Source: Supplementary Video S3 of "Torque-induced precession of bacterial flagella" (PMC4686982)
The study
The authors combine fluid-mechanics simulations, theory and bead-assay experiments to study how a flagellar filament moves when the motor at its base applies torque. The cells are E. coli strain JHC36 (ΔcheY, sticky fliC, ΔpilA, ΔmotAmotB) carrying a plasmid for PomA and PotB, so that the motors are chimeric. The cell body is stuck to glass, and a 250 nm gold nanoparticle is attached to a truncated flagellum as a probe of its position.

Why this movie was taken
It is one of three example bead recordings (S1–S3) whose bead centroids were tracked over time. The bright spot is the gold nanoparticle; no other marker is described. Single panel, inverted microscope, high-speed camera at 2000 frames per second, 23 °C. The file has 300 frames, of which only about 124 are distinct, so the real time per file frame is unsure. A white bar lies along the bottom; its length is not stated. The file has no descriptive caption; it is identified by its number.

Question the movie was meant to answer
What path does the bead follow over time as the flagellar motor turns, and how fast does it move?

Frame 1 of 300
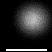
A single bacterial flagellar motor is about to report its motion through a gold bead, because the motor, hook and filament stub are all invisible here. In this E. coli strain the native MotA/MotB stators are replaced by PomA/PotB. From other work, these chimeric units let Na⁺ flow down its gradient into the cell and use that energy to push on FliG in the rotor's C-ring. Torque then passes through the rod and the flexible hook to the filament. Without CheY, no CheY-P can bind the rotor and trigger switching, so the motor should turn only counterclockwise. The sticky FliC stub holds the 250 nm bead, and the cell body is fixed to glass, so the motor must swing the bead against viscous drag. Such a small bead is a light load, leaving the motor free to spin fast, and the path may also reflect hook bending, stub tilt and the nearby surface.

At this moment the bead is attached and in view as one broad spot, widened by diffraction and so not a measure of bead size, lying off the centre of the field. That gives one point on its path. Whether the motor is turning, and whether the bead's path is a simple circle, cannot yet be told.

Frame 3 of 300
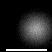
The motor is probably turning and swinging the filament stub around, because the bead moves on in the same general direction over two successive steps. The steps are similar in length and the second bends slightly from the first, so the track looks like the start of an arc rather than a back-and-forth jiggle. At this scale drag stops a bead almost at once when force ceases, so continued travel needs continued torque, presumably from PomA/PotB units still pushing on the rotor. Brownian motion of the bead on its flexible hook could still account for part of such a short path.

If the arc's centre lies on its inner side, the bead circles clockwise as displayed. That would fit a counterclockwise motor seen from the cell side, but the viewing geometry is not certain. The bead also looks somewhat dimmer, which might mean a change in height or blur from fast motion. Each file frame holds a new image, so steps are probably 0.5 ms apart, but without the bar's length a linear speed cannot be given.

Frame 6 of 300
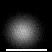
The motor now looks to be driving real rotation, because the bead keeps bending its path the same way over three more steps. It goes first toward the near edge of its track, then sideways, then starts back inward. Its heading has swung by very roughly a quarter turn, all clockwise as displayed. Brownian wobble on the hook should reverse at random, so this weakens that alternative without excluding it. The sense still fits a CheY-less motor turning counterclockwise, viewed from the cell side.

The steps are uneven, with the middle one longest. A flexible hook may store and release some twist and bending, drag may vary as the stub swings near the cell or glass, and a tilted circle would look stretched. Thermal kicks or uneven frame timing could do the same, so this is not evidence of changing torque. The bead has not dimmed further, so the slight dimming noted earlier need not mean a height change. Less than one turn has been seen since the start, so whether the path closes as a circle is open.

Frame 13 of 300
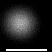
The motor has now driven the bead through about one full turn of heading, all clockwise as displayed, but the path does not close as a simple circle. The bead first curls inward and around in short steps, swings back out in longer ones, then crosses its earlier track and leaves for a part of the field it had not visited in this interval. Random kicks on the hook would rarely keep one sense of turning through a whole loop, so steady rotation by PomA/PotB torque is now well supported.

A small loop followed by an outward sweep hints at two combined motions: probably the stub spins about its own axis while that axis itself swings on the flexible hook. One loop cannot separate this from thermal wobble. Motion blur is a poor explanation for dimming, since the bead is faint at the start of the curl, on short steps, as well as once during the outward sweep; height change remains possible. At 0.5 ms per frame, this loop implies roughly 300 turns per second, plausible for a lightly loaded Na⁺ motor.

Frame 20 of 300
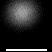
The bead now shows the two-tempo motion suspected earlier: short hesitation, then a long sweep. It steps out to one side, nearly reverses over two short steps, reverses again, and then makes three longer steps in nearly one direction, bending slightly clockwise as displayed at the end, to the far edge of the field. The reversals themselves bend counterclockwise as displayed, which breaks the steady clockwise turning seen up to frame 13.

Sparse sampling is a poor explanation, because the loop before frame 13 was spread over about seven images, enough to follow its sense. If the stub still spins under PomA/PotB torque, its small loop may be seen nearly edge-on here, so that it looks like a line travelled to and fro while the stub's axis carries the bead along. Thermal motion is a serious rival: a free bead this size diffuses tens of nanometres in 0.5 ms. Motor reversal is unlikely without CheY. Whether the hesitation recurs at this same flank of the range should help decide.

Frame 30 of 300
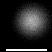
The motor again carries the bead through a small loop and then a broad sweep, the same pattern as around frame 13, so the idea of two combined motions gains support. The bead edges across the far side, falls back inward, curls round in short steps, strides back across its loop, slows briefly and takes two more long steps round the outer part of its range. Its heading turns clockwise as displayed at all but one negligible bend, adding up to about one and a third turns. No bend in the loop comes close enough to a half-turn to leave its sense open. The clockwise sense lost before frame 20 is therefore back, so the motor had not reversed for good.

The small loop is probably the stub spinning under PomA/PotB torque, and the sweep its axis swinging on the bent hook, apparently in the same sense. The bead dims where the curl turns into the stride and is brightest after it, which might reflect a height change as the stub tilts or a change in how the turning bead scatters light. Thermal motion surely contributes. At 0.5 ms per frame, looping runs near 270 turns per second.

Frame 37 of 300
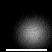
The motor repeats its two-part motion: a small curl, then a sweep across the bead's range to the side nearest the scale bar. Three steps curl the bead back toward the far side, three long strides then carry it across its own track and round the outer edge, and a shorter step ends the sweep. Every heading change is clockwise as displayed and together they make about one turn, but the path ends well away from where it began, so no simple circle fits. No bend is near a half-turn, so the sense is secure.

This repeat strengthens the idea that PomA/PotB torque spins the stub while its axis swings on the flexible hook, and makes pure Brownian motion less likely, though thermal kicks may still shape single steps. The bead dims again during the curl, as it did in the loop before frame 30, and recovers as it strides out; recurrent tilt or a change in the bead's orientation could do this. Looping remains roughly 290 turns per second at 0.5 ms per frame.

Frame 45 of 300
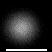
The motor turns the bead through another loop-and-sweep, and this time the sweep carries it off the scale-bar side and onto the neighbouring flank of its range. A long step takes the bead sideways and a second bends away from the scale bar. The bead then curls back on itself over a few shorter steps, rounds the end of a narrow loop, and leaves in two longer strides. Its heading turns a little over once, clockwise as displayed apart from one slight counter-bend between two very short steps.

The loop's average position has also shifted clockwise around the range. This supports PomA/PotB torque spinning the stub while its axis swings more slowly the same way on the flexible hook. The loop is narrower than the last one, perhaps because its plane is seen more obliquely here. The bead dims twice, once in the curl and again as it rounds the loop's end, so dimming is not tied to a single point of the loop, which weakens a simple tilt explanation. Looping is about 300 turns per second at 0.5 ms per frame, as before; thermal kicks limit the precision.

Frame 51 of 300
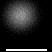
The motor again carries the bead through a hesitation followed by a sweep, with the fast loop collapsed almost to a point. The bead takes one long step toward the edge of its range, slips back slightly and barely moves over the next two steps. It then takes three lengthening steps away from the scale-bar side. The smallest steps give no reliable turning sense or new speed.

This pause lies on the same flank where the bead shuttled around frame 16, about 32 frames or 16 ms earlier, which is also about the time the average position has taken to come round. A place on the circuit therefore seems to favour it, and a chance thermal kick or a lapse in torque becomes less likely. If PomA/PotB torque spins the stub while its axis swings the same way on the hook, and the loop is seen nearly edge-on here, the bead should nearly stall where its backward stroke opposes the swing and race where the two add. Contact with a surface at that flank is an alternative. The bead is brightest late in the pause but also dims during it, and is dim on the longest step, so motion blur can explain only part of the dimming.

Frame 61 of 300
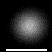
The motor takes the bead through another tight curl and then a sweep, and the sweep now heads back toward the scale-bar side, where the bead last sat around frame 37. The bead steps outward, falls back over several steps, curls tightly, strides across its own track to the far edge, then bends round the outer part of its range in long steps toward the scale bar. Every heading change is clockwise as displayed, totalling about one and a half turns, so the clear sense of looping returns as soon as the bead leaves the flank where it stalled. Looping is about 290 turns per second at 0.5 ms per frame.

The bead's average position has now gone most of the way round its range since frame 37, the same way as the loops. That is what a stub spinning under PomA/PotB torque should do if its axis swings several times more slowly on the bent hook, though chance wandering remains possible. The bead is faintest in the curl and brightest in the stride out of it, so step length alone does not explain the dimming.

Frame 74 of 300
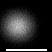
The motor drives the bead through two successive loops here, each opening into a sweep. The bead curls inward, strides out and round the outer edge to the scale-bar side, curls inward again in short steps close to the bar, and strides off to the next flank. No heading change runs counterclockwise as displayed, and they total two full turns. The two inward curls come about seven frames apart, so looping runs near 290 turns per second at 0.5 ms per frame. A sense kept through two whole loops makes pure thermal wobble a poor explanation and supports steady PomA/PotB torque.

The bead's average position has reached the scale-bar side again and moved on, completing a slow circuit since about frame 37. That took some 30 frames, or 15 ms, so the stub's axis swings on its bent hook at about 65 turns per second, four to five times slower than the looping. The second loop is narrower than the first, as it was on this side before frame 45. One circuit cannot show regularity.

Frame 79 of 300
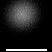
The motor shows hesitation and then a sweep again. The bead shuttles over three short steps, away from the scale-bar side, back toward it and away again, then makes two rapidly lengthening steps to the far edge, the last bending clockwise as displayed. The reversals are too straight to fix a loop's sense.

This is the third hesitation on the same flank, after those around frames 16 and 48, and they are roughly 30 frames or 15 ms apart, one slow circuit each. Thermal kicks should not keep to one place, so the pause is better read as part of the geometry: PomA/PotB torque keeps spinning the stub, its loop probably seen nearly edge-on here, and the resulting back-and-forth stroke opposes the swing of the axis during the pause and adds to it during the sweep. Thermal kicks may still set how complete each stall is. The bead dims on a short step as well as on the longest, so blur alone cannot explain dimming.

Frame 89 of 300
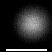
The motor carries the bead through another small loop and then a sweep, with its sense clearer than in the two-tempo pattern before frame 79. The bead steps slightly outward, falls back toward the scale-bar side, curls away in short steps, strides across, pauses, and strides back toward the scale bar. Every heading change is clockwise as displayed, totalling about one and a third turns.

The average position also moves on clockwise, as a second slow circuit predicts. That supports PomA/PotB torque spinning the stub while its axis swings more slowly the same way on the bent hook. Thermal kicks probably still shape single steps, but the contrast between stride and pause is several-fold, as expected if spin and swing alternately add and oppose. The bead is brightest after the stride across, so blur does not govern brightness.

At 0.5 ms per frame, looping is about 270 turns per second.

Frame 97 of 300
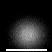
The motor drives one of its cleanest loops so far, and it opens straight into a sweep. The bead steps toward the scale-bar side, swings back away from it, curls over and strides out again, then runs to the scale-bar edge and bends along it. The heading turns clockwise as displayed throughout, apart from one negligible bend, totalling slightly over one turn, and no bend is close to a half-turn, so the sense is well fixed. That makes pure Brownian wobble less likely and supports steady PomA/PotB torque.

The bead was also on the scale-bar side around frames 37 and 67. Three visits about 30 frames, or 15 ms, apart suggest that the slow swing of the stub's axis on the bent hook recurs regularly, near 65 turns per second. Looping here is roughly 270–315 turns per second, so each slow circuit contains between four and five loops. The bead dims strongly on one stride of the sweep and recovers by its end, leaving a height or orientation change possible.

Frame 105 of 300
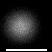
The motor carries the bead around a narrow loop that almost closes, then repeats the loop's opening stride and bends into a sweep away from the scale bar. The bead strides inward, curls over in a short step, and returns in two more nearly to its frame-97 position, then passes close to its first landing point again. Earlier loops usually ended well away from their start, so here the backward stroke of the spin seems nearly to have cancelled the slow swing. The loop runs clockwise as displayed, although one small counter-bend is within positional uncertainty and the turn at its end is nearly a reversal. Its narrow shape resembles the loops seen on this side before frames 45 and 74.

The sweep then takes the bead clockwise around its range, as expected if PomA/PotB torque spins the stub while its axis swings on the bent hook. Thermal kicks could still blunt or exaggerate single steps. The heading turns about once in a little over 3 ms, near 300 turns per second, but so flat a loop gives a poor clock. The bead is faintest on a short step, so blur again does not explain dimming.

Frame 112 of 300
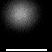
The motor's fast loop collapses into a shuttle here, then gives way to a sweep, as it did before frames 20, 51 and 79. The bead moves away from the scale-bar side, slows, drops back over two moderate steps, and reverses again. It then takes two long strides to the far edge, bending clockwise as displayed only at the end. Read the short way round, the reversals are counterclockwise, so this interval by itself does not show the usual sense or give a loop speed.

This is the fourth shuttle on the same flank, again about 16 ms after the last. Recurrence at one place in the circuit argues against thermal kicks, lost torque or a motor switch, which CheY-less motors should not make. A loop seen nearly edge-on, probably because the stub is tilted most away from the line of sight here, would flatten into such a to-and-fro while PomA/PotB torque keeps spinning the stub.

The slower motion keeps its order: scale-bar side at frame 97, one flank at 105, the opposite side now, clockwise again, at about 60 turns per second since frame 79. The bead is brightest at the turning point of its backward stroke, so blur still does not set brightness.

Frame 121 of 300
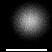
The motor carries the bead through another loop that opens into a sweep, and the clear turning sense missing at frame 112 returns. The bead steps across, falls back toward the scale-bar side, curls tightly, rounds the far edge in long strides, and bends back toward the scale bar. Every heading change is clockwise as displayed, totalling about one and a third turns, and even the sharpest falls short of a reversal. Looping is roughly 310–340 turns per second at 0.5 ms per frame.

The average position also moves clockwise again, so PomA/PotB torque probably still drives both stub spin and axis swing. One possible link is the torque itself: the motor turns about an axis fixed in the cell, while the bent hook holds the stub at an angle to it, so part of the torque would spin the stub and part would push its tilted axis round in the same sense, against drag. Rolling against a nearby surface would be expected to push it the opposite way. Thermal kicks may still shape single steps. The bead is brightest after a long stride, so blur does not control brightness.

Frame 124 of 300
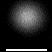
The motor turns the bead out of the previous sweep into the first half of a new loop. The bead moves sideways in a step that dips slightly toward the scale bar. It then swings away from the bar in its longest step, and doubles back sideways. Both heading changes are clockwise as displayed and total about half a turn, which fits continued PomA/PotB torque spinning the stub. Such a short arc could still include thermal kicks and cannot test the slow swing of its axis.

The bead is faintest after the longest step, which blur or a change in height or orientation could explain, and partly recovers.

Every file frame so far has been a new image, so frames 1–124 cover about 62 ms: nearly four slow circuits at about 60–65 turns per second, with loops mostly at 270–340. The present arc is locally faster, near 500, but only two bends define it.

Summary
Na⁺ flow through chimeric PomA/PotB stator units presumably drives the rotor, which passes torque through the rod and flexible hook to the filament stub. Only the bead on that stub is visible, and without CheY the motor should not switch. From frame 3 onward the bead kept moving. It completed a first full turn of heading by frame 13, then alternated tight curls with broad sweeps, clearly at frames 30, 37, 61–74, 89 and 97. Hesitations or shuttles replaced readable loops around frames 16, 48, 76 and 108, each time on the same flank of the range.

Its average position also circulated regularly: scale-bar side near 37, 67 and 97, far side near 20, 51, 79 and 112. Both motions run clockwise as displayed. They probably reflect stub spin and slower swinging of its axis on the hook, with Brownian kicks added. Every one of the 300 file frames is a new image, so the movie spans about 150 ms. Frames 125–300 continue the same pattern, about nine slow circuits in all, with no lasting stop or reversal.

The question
The movie answers this well for path and turning rate. The path is not a simple circle: small loops travel around a wider, slower, oval circuit, roughly 1.6 times as long as wide. At 0.5 ms per frame, the slow circuit runs at about 60 turns per second and the looping at about 280 (near 300 early on), between four and five loops per circuit. The authors' own traces give ~57 and ~280, which supports that frame interval. The loops are about half the size of the circuit. Linear speed is less sure because the bar's length is not stated. If the spin radius is ~50 nm, as the authors report, the bar is near 500 nm and the bead moves at roughly 90 µm per second on average.

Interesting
1. The slow swing follows the fast loops' sense. If a bent hook holds the stub at an angle to the motor's fixed axis, part of the motor torque could spin the stub and part could push its tilted axis round the same way. Confident of the shared sense, moderately of the cause; rolling on a nearby surface should give opposite senses. Lowering Na⁺ should slow both motions, keeping their ratio if torque and drag alone set it; changing hook stiffness or stub length should alter the ratio through the tilt. In companion movie S1 the slow circuit runs counterclockwise as displayed, so displayed sense probably depends on how the cell lies.

2. The bead hesitates once per slow circuit, always on the same flank. There the loop flattens almost to a line, but the bead still strokes to and fro every 3.5 ms, so spin has not stopped. The stub is probably tilted so that its loop is seen nearly edge-on, and the backward stroke opposes the swing. Confident that the hesitation is tied to place, moderately of the geometry. Three-dimensional tracking should show depth motion there.

3. Bead brightness does not follow step length, so motion blur cannot explain it. Instead it rises and falls about twice per loop, by roughly a tenth each way. A slightly non-spherical bead turning with the stub would scatter light this way; a height change might be expected once per turn. Moderately sure of the rhythm, unsure of the cause. Rotating the illumination's polarization, or imaging a surface-fixed bead, would test this.

